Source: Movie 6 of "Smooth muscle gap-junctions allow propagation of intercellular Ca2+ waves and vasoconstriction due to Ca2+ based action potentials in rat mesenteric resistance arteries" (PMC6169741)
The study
The authors mount isolated artery segments about 3 mm long, image smooth muscle calcium and measure force at both ends, to test how signals and constriction behave along the vessel.

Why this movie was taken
To record an artery with intact endothelium, without a local KCl pulse, in 1 µM BayK 8644 (activates L-type calcium channels) and then with 10 mM TEA (blocks potassium channels) added; labels mark each drug. Greyscale is fluo-4 fluorescence, brighter when calcium rises. Single panel, Nipkow disc confocal, 23 °C. T1 is the downstream end and T2 the upstream end, about 3000 µm apart; the arrow shows bath flow from T2 towards T1. No clock or scale bar is seen in the first and last frames; the frame interval of this file is not stated.

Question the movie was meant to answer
Does smooth muscle calcium change when TEA is added to an artery in BayK 8644, and if so, where and when along the vessel?

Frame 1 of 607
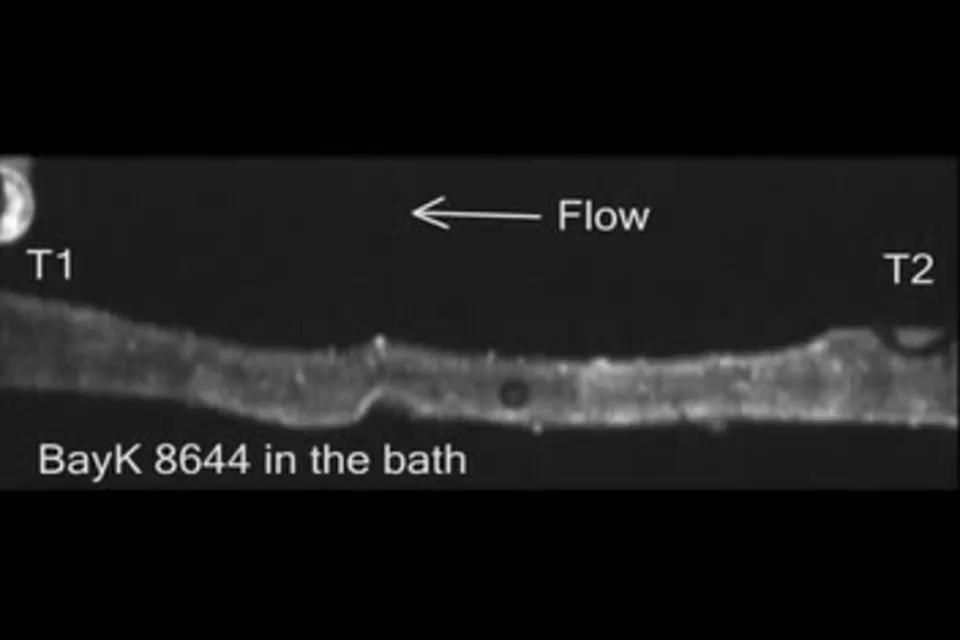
The smooth muscle cells of this rat mesenteric resistance artery wrap around the vessel and set its diameter, coupled by gap junctions to one another and, through the intact endothelium, probably along the vessel's length. Their calcium follows membrane voltage: depolarisation opens L-type channels, calcium enters, and calmodulin-activated myosin light chain kinase drives contraction. Potassium channels, both voltage-gated and calcium-activated (BK), oppose this by letting potassium out and holding the membrane negative. BayK 8644 favours long L-type openings, but the channels still need depolarisation to open much, so an artery in the drug can stay quiet while potassium current dominates. TEA at 10 mM should remove much of that brake, testing whether the muscle becomes able to generate calcium spikes, and whether these start at one site and spread or arise everywhere together.

With BayK 8644 alone, the artery appears to be near rest: fluo-4 is dim to moderate along the wall, with no segment standing out as a strong calcium rise. The T2 half is somewhat brighter than the T1 end, which could reflect dye loading or focus as easily as calcium. The notch in the wall toward T1 is probably a fold or branch stump, since no matching calcium rise marks it as an active constriction. One frame cannot exclude slow or intermittent activity.

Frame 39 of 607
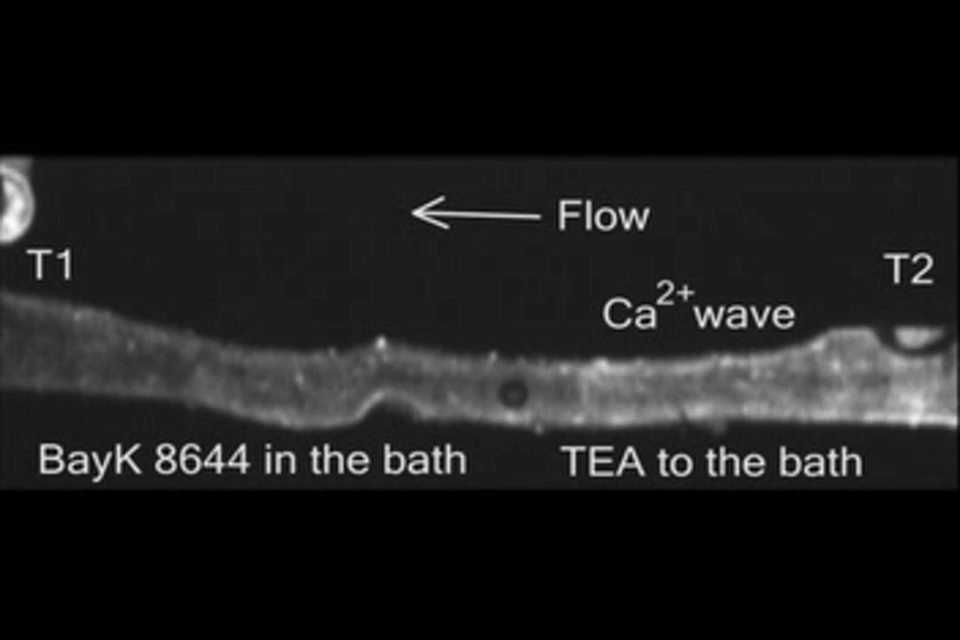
The smooth muscle at the T2 end has begun to raise its calcium about five frames after the TEA label appears: fluo-4 brightens across the full width of the wall beside the T2 mount, while the middle of the artery and the T1 end stay at their earlier level. In BayK 8644 no wave ran, but the wall was not entirely still. The cells beside T2 drifted up by about 4% over the 15 to 20 frames before the rise, starting before the TEA label, while the T1 side did not.

That slow foot is probably subthreshold depolarisation with a little L-type entry; either TEA reached T2 before the label or these cells were already drifting. TEA probably blocks enough potassium current for the BayK-primed channels then to let calcium in regeneratively. The upstream end may fire first because flow delivers TEA there first, though strain or injury at the mount could also make it excitable. The on-screen label calls this a calcium wave, but so far only a local onset is seen; conduction through gap junctions is not yet shown. The wall has not visibly narrowed, as expected if force development lags behind calcium.

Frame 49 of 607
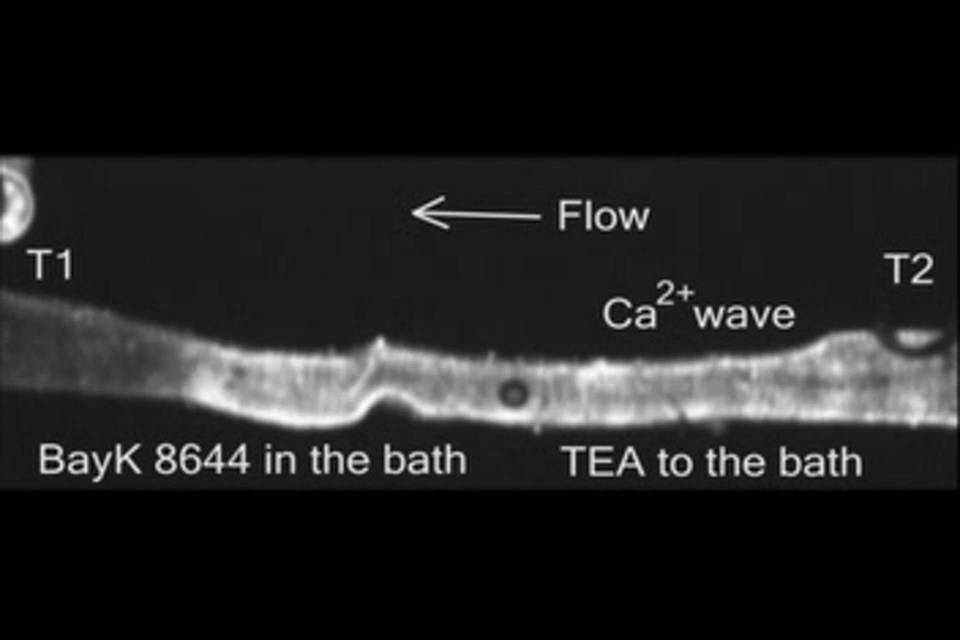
The smooth muscle now conducts a regenerative calcium wave along the artery. The rise that began at T2 has advanced as one front across the full width of the wall, past the fold and to the edge of the T1 segment, which is still at its resting level. Each newly reached segment rises strongly rather than fading with distance, so the cells probably re-fire the signal: gap-junction current depolarises the next cells, and their BayK-primed L-type channels open with TEA restraining repolarisation.

Taking the mount spacing as scale, the front averages about 250 µm per frame up to the fold and about 180 beyond it. Steps vary nearly as much within each stretch, so any slowing is modest and could reflect slightly poorer coupling or excitability downstream. TEA carried by the flow travels the same way and could still set the timing, although the sharp front favours conduction. Calcium stays high behind it, where circumferential cells show as transverse bands. Clear narrowing is not yet visible, so contraction apparently lags.

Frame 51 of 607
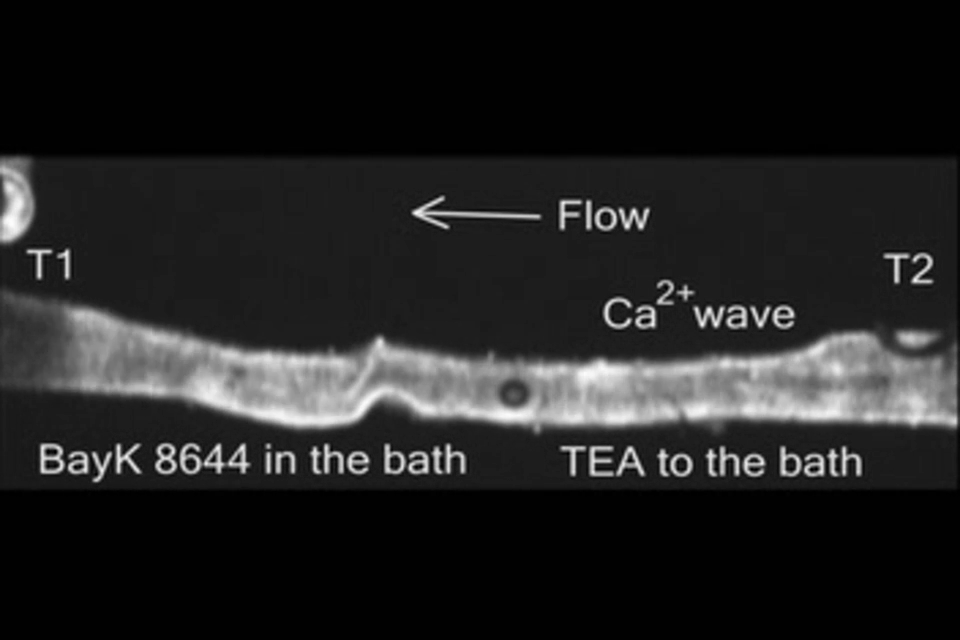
The smooth muscle of the T1 segment has now joined the calcium wave. Cells that were at rest two frames ago brighten from one side of the vessel to the other, leaving only a short stretch beside T1 still dim. The front advanced roughly 400 µm, taking the mount spacing as scale, so it holds the pace of about 180-190 µm per frame it has kept since the fold. It therefore has not faded over most of the vessel's length, which supports cell-to-cell re-firing through L-type channels over passive spread. Nor does it keep slowing.

These cells end up dimmer than those just upstream, but they also started dimmer, so dye loading, focus or a smaller rise could explain that. Faint transverse bands fit recruitment of circumferential muscle cells. Calcium stays high back to T2, probably because TEA slows repolarisation and BayK prolongs channel opening. The wall outline is nearly unchanged, so contraction still lags. TEA arriving with the flow remains a possible influence on timing.

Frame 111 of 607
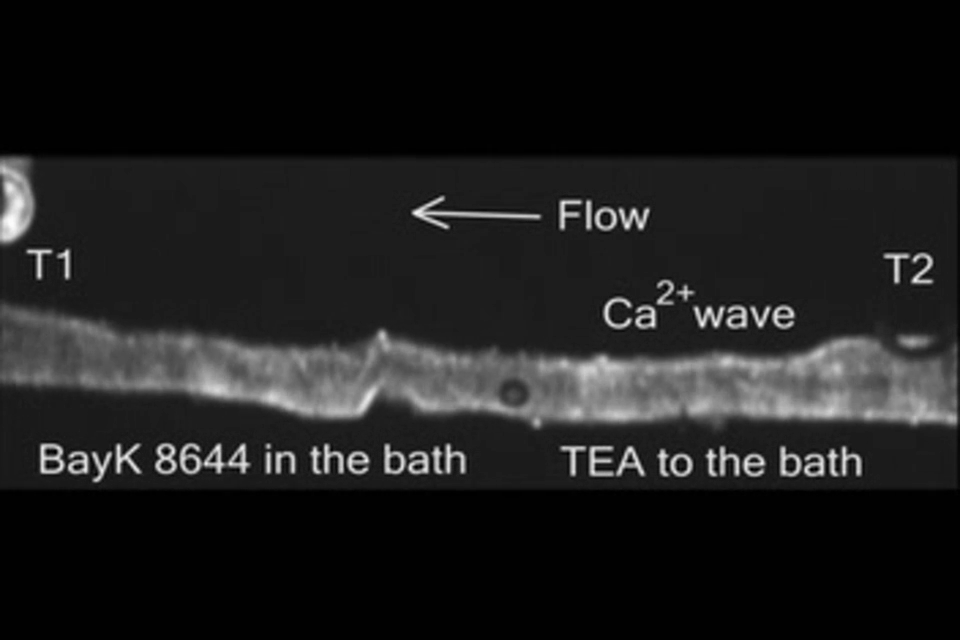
The smooth muscle has finished conducting the wave and is now contracting while its calcium slowly falls. The last dim cells beside T1 joined within about two frames, so the wave crossed the whole visible artery in roughly 15 frames. The muscle then pulled the wall inward, mostly over the next 10 to 40 frames: the T1 segment narrows by roughly a fifth and the wall nearer the fold is drawn in and roughened. This movement appears after the front has passed, as expected if calmodulin, myosin light chain kinase and crossbridge cycling must follow the calcium rise.

Fluo-4 declines gradually, with no clear recovery front, and falls most between T1 and the fold. L-type channels are probably inactivating as remaining potassium current repolarises the cells and pumps clear calcium. Tissue leaving the confocal plane or bleaching could add to the dimming. The T1 end is still brighter than its unexcited cells were, so calcium there has probably not returned to rest, consistent with TEA and BayK prolonging the response.

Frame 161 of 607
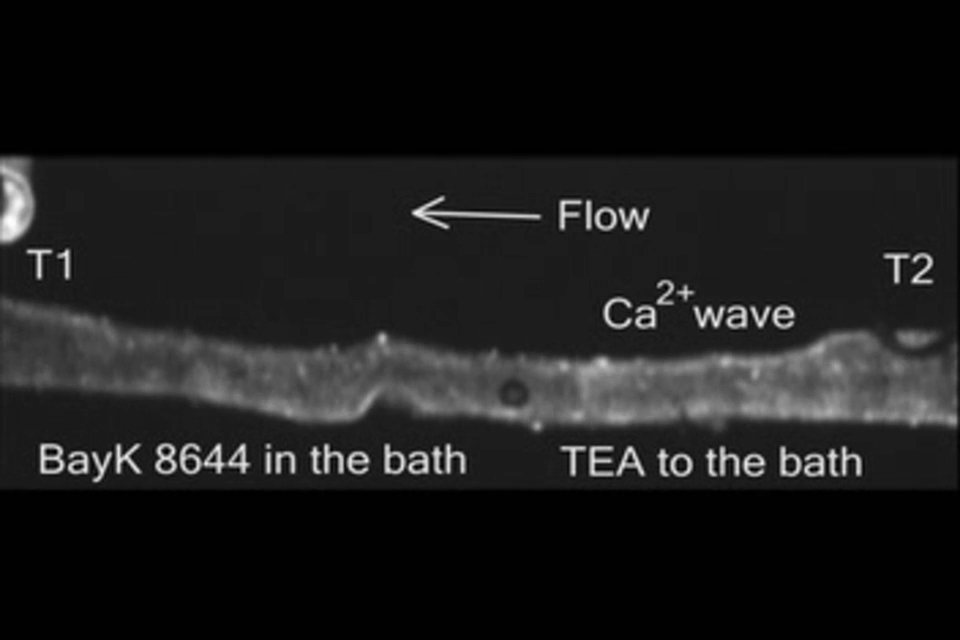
The smooth muscle is recovering: calcium keeps falling along the whole artery, and the wall begins to relax. Fluo-4 dims smoothly, with no recovery front and no second wave. The T1 segment widens by roughly a tenth and the fold softens, so crossbridges are probably detaching as myosin phosphatase outpaces the weakening calcium-calmodulin drive. Widening also spreads and shifts the wall in the focal plane, which may exaggerate the dimming.

The T1 side becomes dimmest while the T2 half, which fired first, stays brighter. Recovery therefore does not simply retrace the order of activation, although T2 was also brighter at rest. L-type inactivation, residual potassium current and calcium pumping probably end the response together. With no washout marked, TEA and BayK 8644 are presumably still present, so this looks like a transient spike rather than a lasting plateau, and the muscle may need time to regain excitability. Small bright spots stay fixed as the wall dims, so they are not a new wave.

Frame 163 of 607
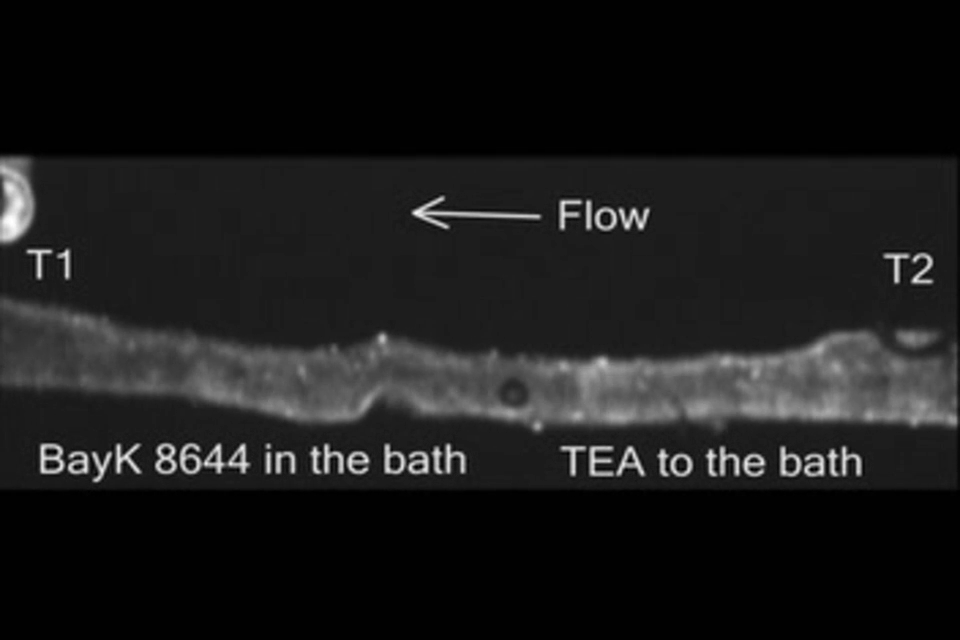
The smooth muscle did not visibly change over these two frames: fluo-4 along the wall, the vessel's width and the fold all match the previous frame, with the T2 half still somewhat brighter than the T1 side. The authors' wave label disappears here, but no step in calcium accompanies it, so it marks their judgement that the event is over rather than a sudden shutdown of the cells.

This stillness fits a slow recovery, in contrast to the front, which crossed roughly 400 µm in the same number of frames. Activation is probably fast because L-type opening feeds back on voltage from cell to cell, whereas calcium removal by pumps and crossbridge detachment have no such feedback. No new rise starts at T2, although TEA and BayK 8644 are presumably still present. Whether the muscle is refractory or simply between spikes cannot be told from so short an interval.

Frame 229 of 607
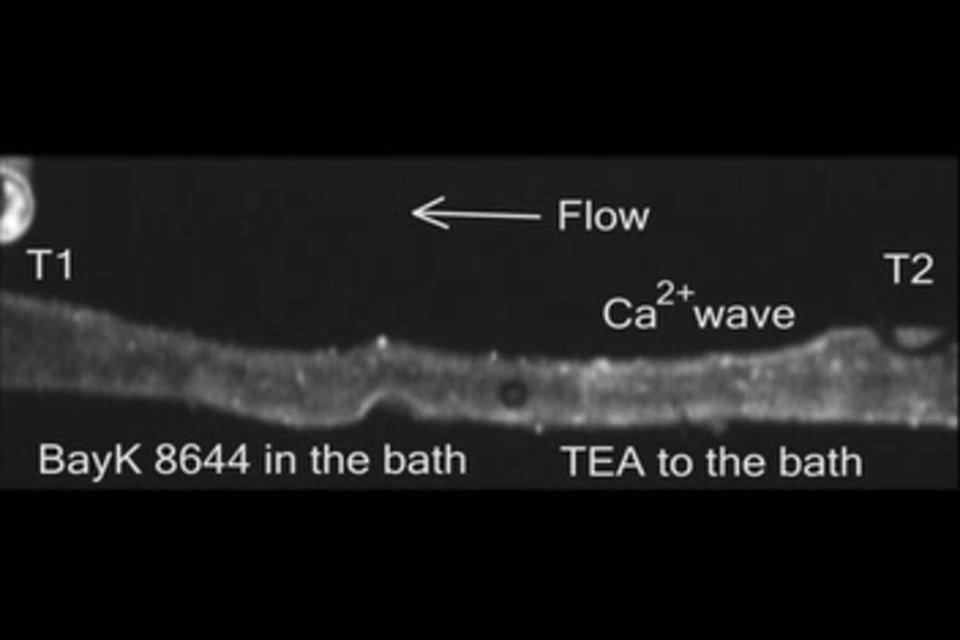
The smooth muscle has spent this interval finishing its recovery: calcium drifts down a little further, most visibly toward T1, and the T1 segment widens by another tenth or so as crossbridges probably keep detaching. The decline is gradual, without a recovery front, and the T2 half remains the brighter part, as it was before the first wave.

The authors' wave label has returned, so they place a second event here, but the wall shows no distinct front yet. What has begun is a slow foot beside T2: over about the last ten frames fluo-4 there creeps up by about 5%, grading to nothing by mid-vessel, while the fold and T1 segment show no rise. A similar creep preceded the first wave. These cells are probably depolarising toward threshold, with L-type channels recovered from inactivation while TEA still restrains repolarisation. Repeated firing from T2 would also weaken the idea that TEA's first arrival set the wave's timing, pointing instead to a locally excitable, pacemaker-like site there. That needs a visible front to confirm.

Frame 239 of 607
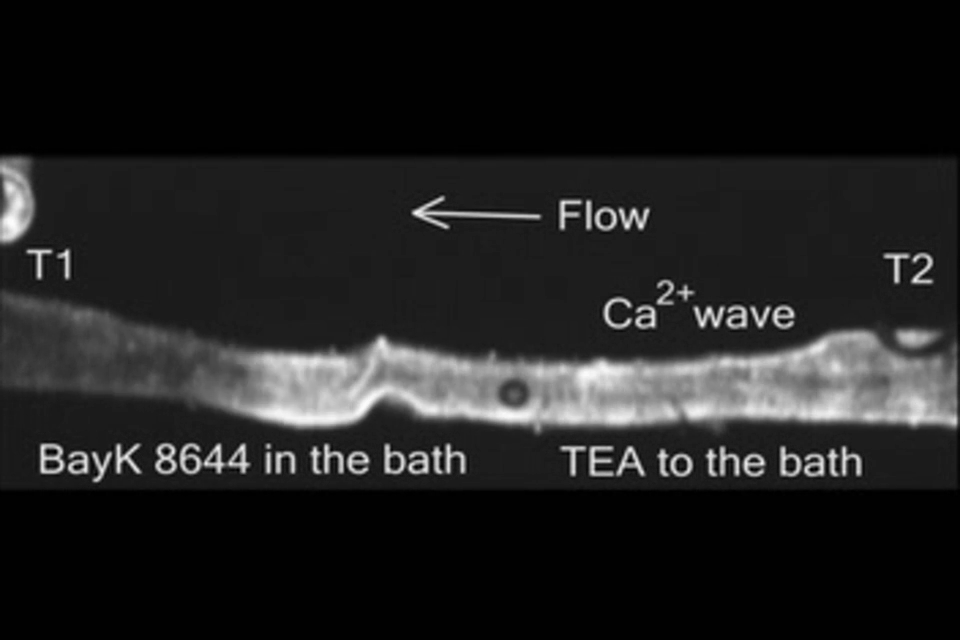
The smooth muscle has fired a second regenerative calcium wave, again starting beside T2 and running toward T1. Fluo-4 rises across the full wall as one front, passes the fold and is nearing the still-dim T1 segment. This confirms that the slow creep beside T2 was the start of a new event. TEA had already been present throughout the first wave and recovery, so its first arrival cannot easily explain this timing. A locally excitable site near T2 is now more likely, with gap-junction current passing from cell to cell and BayK-primed L-type channels re-firing it.

The recovered muscle is excitable again, so the calcium decline was probably temporary inactivation rather than exhaustion. Taking the mount spacing as scale, the front covers about 180-240 µm per frame throughout and does not slow at the fold, so this pass does not repeat the modest slowing of the first. The fold is therefore unlikely to be a lasting weak point in coupling. Calcium stays high behind the front, and the wall has not clearly narrowed yet.

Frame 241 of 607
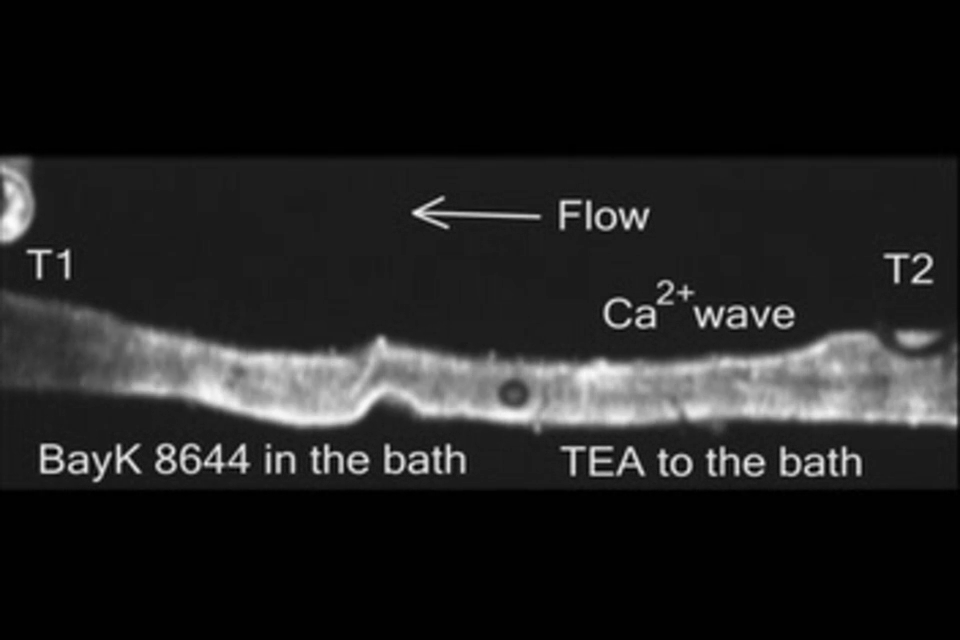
The smooth muscle of the T1 segment is being recruited into the second wave, as it was in the first. Cells at rest in the last frame now show raised fluo-4 from one side of the vessel to the other, and only a stretch next to T1 stays dim. These downstream cells have therefore also regained excitability, probably as their L-type channels recovered from inactivation.

The front advanced roughly 400 µm, taking the mount spacing as scale, so its pace of about 210 µm per frame is nearly what it was upstream of the fold. Conduction holds steady rather than fading, consistent with each cell re-firing on gap-junction current. The wall edges look brightest, probably because more muscle lies edge-on in the optical section there. Calcium remains high back to T2, and the vessel's outline is nearly unchanged, so contraction again lags behind the calcium rise.

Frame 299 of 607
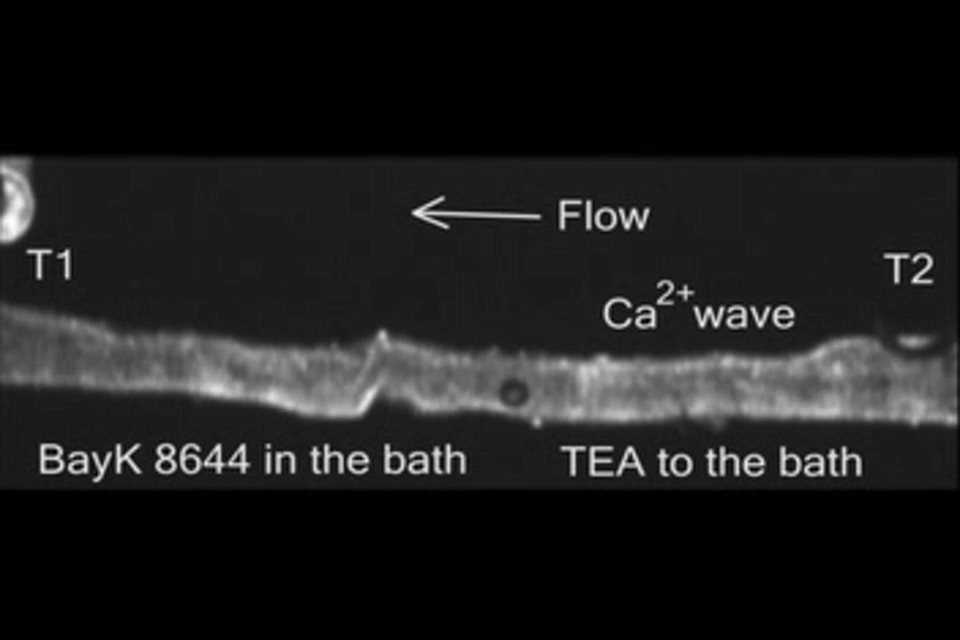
The smooth muscle has completed the second wave and is contracting while its calcium declines, the same sequence it followed after the first. The cells beside T1 join within about four frames of the last note, so conduction again reaches the whole visible artery, in about 15 frames from T2. The front slows somewhat over the last few hundred micrometres, to roughly 130 µm per frame. The wall then pulls inward over the following frames. The T1 segment ends roughly a fifth narrower, the fold sharpens and the wall beside it is drawn in.

Fluo-4 is already falling as the narrowing develops, and the wall stays narrowed as the signal drops further. This fits slow crossbridge activation: myosin phosphorylated during the spike probably keeps cycling after calcium has passed its peak, more so at 23 °C. The decline is smooth along the vessel, with no recovery front, probably through L-type inactivation, residual potassium current and pumping. Tissue shifting in focus may add to the dimming. The T1 cells remain brighter than before the wave reached them, so recovery is incomplete.

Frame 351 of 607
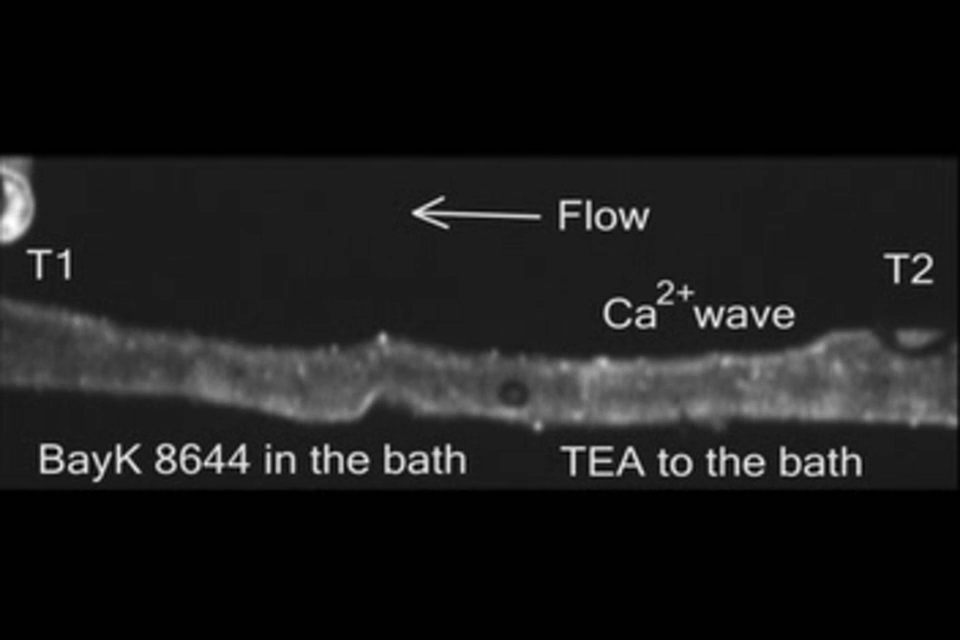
The smooth muscle is recovering from the second wave much as it did from the first: calcium falls along the whole artery while the wall relaxes. Fluo-4 dims smoothly, most clearly between T1 and the fold, with no recovery front and no new rise beside T2. The T1 segment widens by roughly a tenth and the fold loosens, so myosin phosphatase is probably gaining on myosin light chain kinase as calcium-calmodulin drive weakens. Tissue moving in focus may exaggerate the dimming.

About 120 frames after onset, both events have reached a similar stage, low calcium with partial relaxation. TEA and BayK 8644 therefore seem to support repeated, self-ending spikes rather than a sustained plateau, probably because L-type inactivation and residual potassium current end each one and pumps then clear calcium. The two onsets were roughly 190 frames apart; a pacemaker-like site near T2 would be supported by a third wave after a comparable pause, but two events cannot establish a rhythm.

